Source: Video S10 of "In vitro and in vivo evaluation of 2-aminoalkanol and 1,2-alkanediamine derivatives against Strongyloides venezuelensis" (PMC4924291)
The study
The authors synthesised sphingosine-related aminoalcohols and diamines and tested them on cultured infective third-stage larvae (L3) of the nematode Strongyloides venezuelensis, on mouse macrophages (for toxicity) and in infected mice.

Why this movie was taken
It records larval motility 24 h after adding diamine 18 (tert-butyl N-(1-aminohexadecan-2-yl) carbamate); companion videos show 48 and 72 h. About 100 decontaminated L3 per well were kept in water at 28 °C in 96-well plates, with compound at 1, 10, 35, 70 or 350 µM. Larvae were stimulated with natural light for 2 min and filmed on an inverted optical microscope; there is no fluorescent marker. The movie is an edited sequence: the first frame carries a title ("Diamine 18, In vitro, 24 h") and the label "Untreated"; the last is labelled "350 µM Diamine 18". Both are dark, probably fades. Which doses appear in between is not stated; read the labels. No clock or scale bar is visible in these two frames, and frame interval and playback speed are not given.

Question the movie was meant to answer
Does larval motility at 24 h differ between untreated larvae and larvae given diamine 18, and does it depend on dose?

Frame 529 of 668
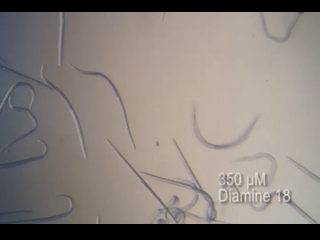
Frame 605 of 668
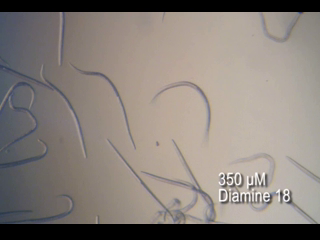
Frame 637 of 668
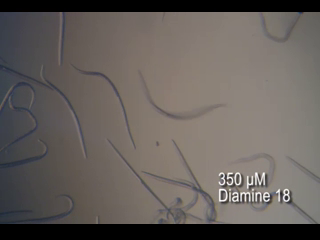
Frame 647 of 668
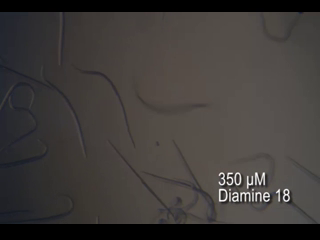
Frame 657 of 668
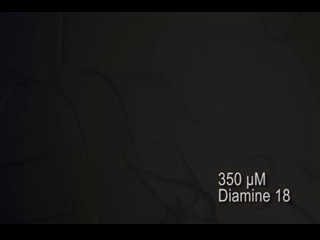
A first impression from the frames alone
Loss of motility looks all-or-none: one full-strength swimmer among still larvae at the highest dose. Seen: one larva goes through U, near-ring, blurred spindle and opposite arch (frames 529, 553, 571, 605, 637) while almost every neighbour keeps its outline to within a tip shift. No intermediate, feebly bending group is obvious in this field. Inference: diamine 18 may inactivate larvae one by one past a threshold, through differences in cuticle permeability, age, lipid reserve or tolerance, and not by grading down muscle power. A small tolerant fraction would matter for treatment. Slow one-ended bending at the right edge of the 70 µM well is a counterexample, and each dose has only one field.

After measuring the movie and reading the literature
One vigorous larva among still ones, but motility is graded
In one field at the highest dose on day one, a single parasitic worm larva swims vigorously while seven separate neighbours lie still, but in five other fields at 70 or 350 µM 14 of 26 hand-picked larvae moved slowly, so the drug does not look like a simple on-off switch.

Infective Strongyloides larvae were filmed after diamine 18, one field per dose and time. The first reader saw one vigorous swimmer among still larvae at 350 µM and proposed all-or-none inactivation. What would settle that, following single larvae over time, cannot be done: each movie shows other fields.

The sight is real. In that field, of eight isolated larvae measured, one was fast, seven still and none slow. The swimmer bends at least as widely and as often as a 35 µM swimmer and two untreated larvae. The still ones move by less than a tenth of a pixel. A hooked larva shifts only as the swimmer's end reaches it, and a clump jerks on its own at times, so a second live larva may be hidden.

The general claim fails a new test with untreated controls, which asks how much of the change over 60 frames already happens in four. In five other diamine 18 fields at 70 or 350 µM, 14 of 26 picked larvae were slow, 3 fast and 9 still. At 350 µM this was 4 of 7 at 48 h and 4 of 5 at 72 h. Four of four untreated larvae were fast. By small tiles, slow outnumbered fast in all five fields, against 3:38, 0:29 and 13:24 in untreated wells. Slow movement is therefore common under the drug, and an on-off switch does not predict it.

Several results cut the other way. The 24 h, 350 µM field itself has no slow larva among eight. Untreated larvae at 72 h also slow down (13 of 37 tiles), so age in water accounts for some of the late slowing. The right-edge larva at 70 µM, the first reader's counterexample, is fast; a different larva there is slow. At 72 h there is no orderly dose effect. I picked larvae after seeing motion maps and set the thresholds. Diamine 17's movie reuses the same 24 h control clips.

Seen: three kinds of movement, fast, slow and none, in single fields. Inferred: larvae pass from one to the next. Untested: why larvae differ, whether by uptake, lipid, age or exposure.

The paper scores larvae as moving or dead, reports loss 'to completion', and plots no motility; both its figures were opened. Larvae still move at 350 µM at all three times. Slow and one-ended movement is already part of published motility scores for Strongyloides larvae, so little is new. Replicate wells, with larvae followed singly and then rinsed, would test for a tolerant minority.

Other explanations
1. All-or-none inactivation past a threshold: about 7%. For: 0 slow of 8 larvae at 24 h, 350 µM. Against: 14 slow of 26 larvae in five other fields at 70-350 µM.
2. Two phases: abrupt at 350 µM by 24 h in that well, slow movers elsewhere coming from lower exposure or other wells: about 15%. For: the contrast between S10 and S11/S12 at one nominal dose. Against: no evidence separating wells; untestable here.
3. Artefact (frozen or mislabelled field): about 3%. Against: swimmer and pushed hook show the field is live; near-duplicate pairs 0.27-0.32 at all 24 h doses.
These sum to 100% with the main reading. Contributors to any of them, untested: uneven exposure within the well; rest. Rest of undisturbed larvae is weakened by 0 still tiles of 41, 29 and 37 in untreated fields, and the clips may be shorter than the 2-minute death criterion.

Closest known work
Nearest opened: PMC11458022 (passages). S. ratti L3 scored 0-4: fast continuous, slower continuous, slow discontinuous, sporadic at one end, none. Same: intermediate movement states in drug-tested Strongyloides L3. Differs: species; score used for commercial drugs, while diamines and aminoalcohols were tested by migration. Left as new: only that diamine 18 on S. venezuelensis gives slow movers too, from single fields.
PMC8705154 (passages): S. ratti 0-3 scale, other drugs.
PMC11434980 (passages): S. venezuelensis L3, active dyes stain larvae and immobilise them; counts mobile or not; no larva-by-larva comparison in passages read.
PMC2217669 (requested, no passage matched): abstract only, tribendimidine.
PMC4924291: the source. Searches 23-26, 28, 29, 35 read as titles and openings; no test of bimodal L3 motility under diamines found.

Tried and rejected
Centreline motion bins as evidence of grading: rejected, the 'partial' bin is 0.14 in untreated and 0.17 at 350 µM, so it does not separate them. First decorrelation boxes as evidence of slowness: rejected, S11/S12 boxes held still neighbours that lower the value, and at 70 µM two boxes gave 0.10-0.11; replaced by tight boxes and a speed ratio with untreated controls. My earlier reading of the right-edge 70 µM larva as slow: withdrawn. The hook 'did not respond': withdrawn, no response can be judged from so few frames. The 'cane' larva at 48 h, 70 µM (60-frame change 0.09) is borderline slow; without it 13 of 26. Monotonic dose effect at 72 h: not found. Beat frequency: not measurable at every 2nd frame with unknown playback.

